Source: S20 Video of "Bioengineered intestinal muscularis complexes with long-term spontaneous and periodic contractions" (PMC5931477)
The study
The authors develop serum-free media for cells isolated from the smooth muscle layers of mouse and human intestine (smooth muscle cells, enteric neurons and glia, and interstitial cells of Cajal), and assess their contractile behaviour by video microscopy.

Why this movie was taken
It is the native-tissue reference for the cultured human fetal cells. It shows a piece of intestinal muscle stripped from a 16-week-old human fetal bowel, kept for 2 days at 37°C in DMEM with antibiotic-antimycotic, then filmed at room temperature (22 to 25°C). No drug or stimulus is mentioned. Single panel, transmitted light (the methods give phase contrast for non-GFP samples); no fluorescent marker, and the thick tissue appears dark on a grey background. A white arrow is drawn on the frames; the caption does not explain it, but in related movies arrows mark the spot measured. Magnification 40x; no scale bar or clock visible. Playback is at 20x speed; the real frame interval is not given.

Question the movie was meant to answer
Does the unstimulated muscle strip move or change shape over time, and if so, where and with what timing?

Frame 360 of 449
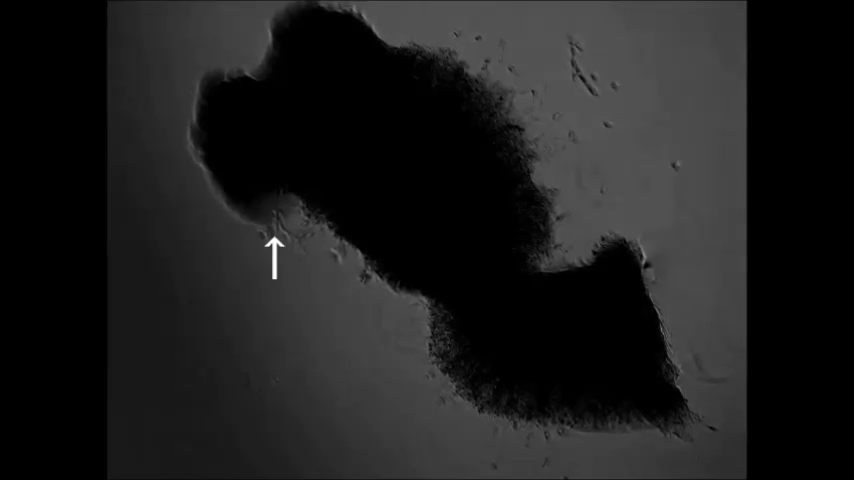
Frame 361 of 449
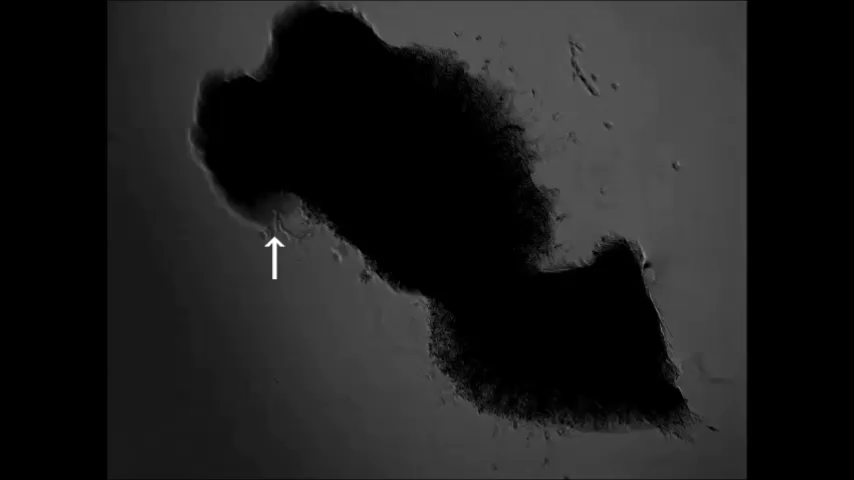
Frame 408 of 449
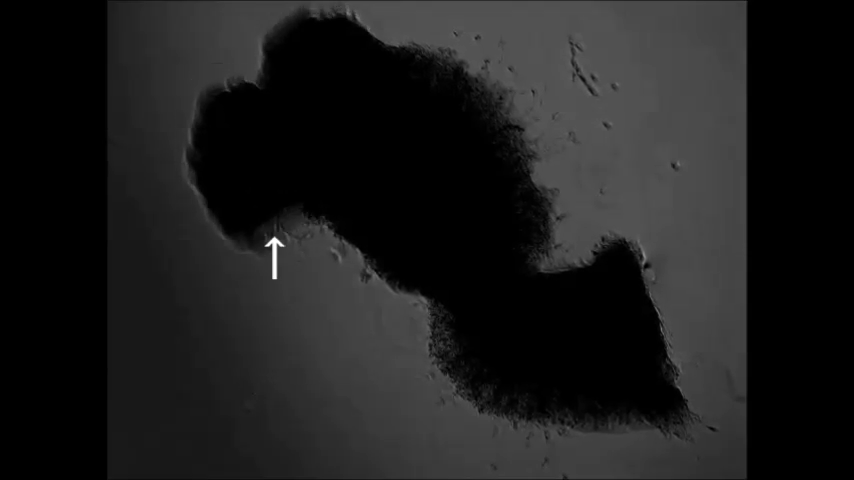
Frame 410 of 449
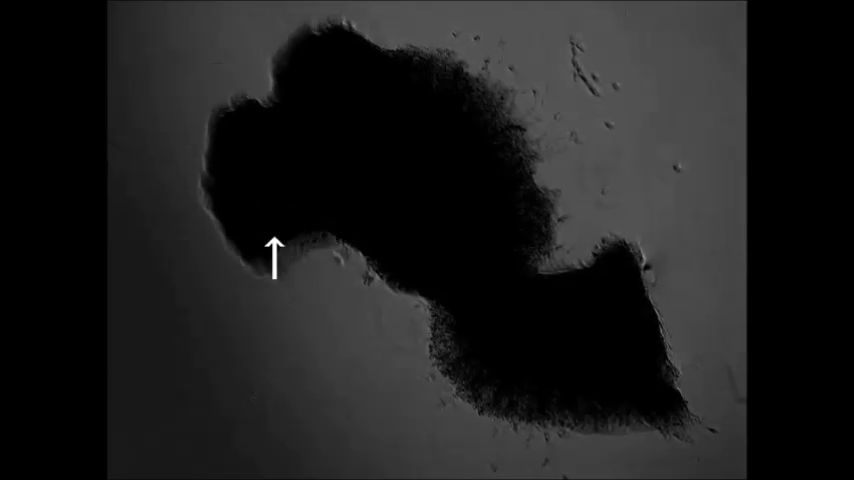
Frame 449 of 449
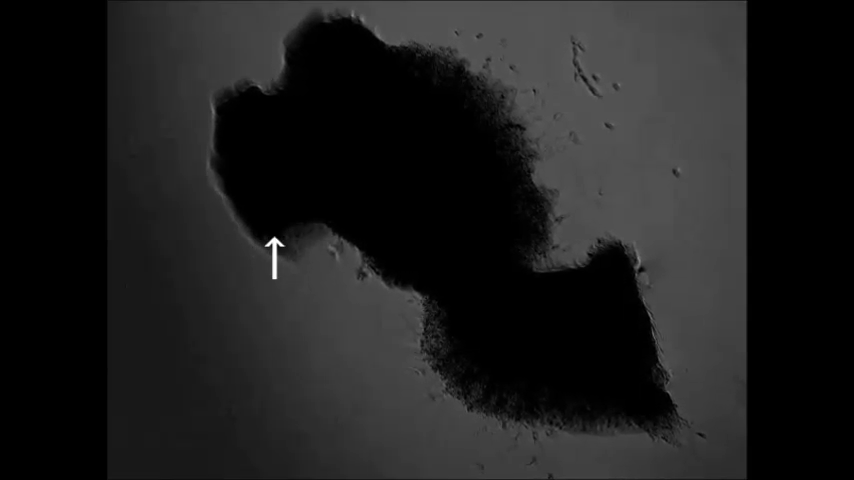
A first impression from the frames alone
The unstimulated strip makes one abrupt, coordinated, partly reversible contraction after minutes of near quiet. Seen: the lobe bends over the arrowed notch from about frame 405, and the strip is shortest near frame 420. By the last frame it has recovered roughly half the shortening, while most loose fragments beside it barely shift. The speed and reversal fit a phasic smooth muscle contraction, and show that tissue kept two days ex vivo is still contractile at room temperature. Inference: excitation recruited many coupled cells almost at once. The trigger (ICC, nerve, or muscle itself) is not visible, and one event gives no frequency.

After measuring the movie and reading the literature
Quiet fetal gut muscle makes one contraction
A piece of human fetal gut muscle kept two days in a dish stayed nearly still for most of a clip of about five minutes, then one end abruptly bent and shortened and began to relax, so this clip shows one strong event and not clearly the regular rhythm its caption describes.

This piece of 16-week human fetal gut muscle is nearly still for most of the clip, then one end contracts hard, once. No drug or calcium test exists for it, so what produced the force, and whether it was truly untriggered, is inferred.

Before frame 404 the strip never shortens by more than 3 px in fifteen frames; in the event it loses 9.7% of its length, is shortest at frame 420, and has regained 47% by the end. Assuming 30 frames per second at the stated 20x, that is about 270 s of near quiet, 10 s of contraction and some 20 s of relaxation. The same clock reproduces the published period of cultured fetal cells.

It is not a simultaneous contraction of the whole strip. The lobed end moves first, then the middle, then the far piece. All four distances from the lobe corner to the middle shorten, by 14-21%, while the far piece stays almost rigid and swings about 3 degrees around a bend at the waist. A larger lobe estimate from a smooth edge was withdrawn. The tissue is opaque, so curling out of plane may contribute.

A knock or fluid movement is unlikely but not ruled out: nothing enters the view and light is steady, and nearby fragments start after the lobe and move with adjacent tissue. Against this, some fragments had returned only halfway by the end. Adhesion release does not easily explain recovery. A phasic muscle contraction is best supported; nerve, pacemaker cell or muscle as its source is untested.

The paper already calls this movie spontaneous and 'periodic', and cites it when saying that cultured fetal cells, with 10-40 s periods, resemble native strips. It plots no strip trace or period in Fig 8. Here a regular movement of 1 px or more would have been found in at least 27 of 28 trials at each of seven edges, and was not. But a weak 32 s fluctuation, below half a pixel, is present in four of four lobe and shoulder traces, so a tiny rhythm cannot be excluded. The other two strips are not shown. The clip is therefore weak support for the frequency comparison, and does not refute it.

Intermittent contractions in human fetal intestine are already described, and gut muscle stays contractile in culture. What remains is one example in a free, stripped, room-temperature piece, led by one end. It is real and mostly ordinary, useful mainly as a caution about the native benchmark. A longer recording at 22 and 37 C, with blockers, would show whether it recurs and what drives it.

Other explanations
1. Touch, fluid movement or dish knock moved the strip with no contraction (0.07). For: fragments move too, return incompletely, and handling is not logged. Against: no object, steady light, lobe moves 4-6 frames before the nearby fragments, and the strip changes shape internally.
2. Real contraction set off by such a stimulus (0.10, inside the 0.85).
3. Release of an adhesion or folded lobe (0.05). For: abrupt, and the strip lengthened about 3 px/min beforehand (569.5 to 580.9 px). Against: 47% recovery in under 20 s.
4. Purely out-of-plane rotation or defocus (0.03 as sole cause).
5. Separate question, a hidden small rhythm: a fluctuation of 31.7 s, 0.24-0.45 px, is the strongest 10-40 s component in 4 of 4 lobe/shoulder edge traces, and there is a 50 s component in some. This lies inside the published 10-40 s range, so a very weak lobe rhythm cannot be excluded; it may equally be slow irregular drift shared by one connected edge.

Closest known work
PMC10170115 (opened at passages), nearest: human fetal small intestine ex vivo at 37 C; 13-15 post-conception weeks, contractions spreading both ways, shape unchanged by TTX; 18 weeks, intermittent with quiet periods that TTX abolishes. Same: spontaneous contraction with quiescence in human gut of similar age. Differs: pinned intact tube at 37 C, repeated events, drug tests. Left as new here: only one example in a stripped free piece after 2 days at room temperature, with lobe-led timing.
PMC5319669 (opened at passages): chick gut, TTX-insensitive, 10-20 mHz, calcium dependent; motile after 3 days in DMEM. Differs: species and regular repetition.
PMC4259486 (opened at passages): rat strips contract periodically after 14 days' culture. Differs: rat, periodic.
PMC5931477: source, opened. PMC12373395, PMC11458798: search openings only.

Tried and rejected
Rhythm search with positive control: artificial 12-35 s movements added to the pre-event edge traces. At 1 px amplitude they were recovered in 27-28 of 28 trials in every one of 7 traces; at 0.5 px only 6, 8 and 20 of 28 at three lobe traces, but 25 of 28 at the shoulder; at 0.25 px, 27-28 of 28 in the middle and far piece. So a regular rhythm of 1 px or more at these edges is excluded, a weaker one at the lobe is not. This is an edge-position test; my version of the authors' intensity FFT only approximates their code.
Whole-strip shortening: rejected. Top-shoulder -38%: withdrawn. Conduction speed from the 7-frame lag: not reported, since the far motion is mostly passive. Mid-right edge trace: rejected, threshold jumps on fuzzy tissue. Postnatal S19 segments: not used.

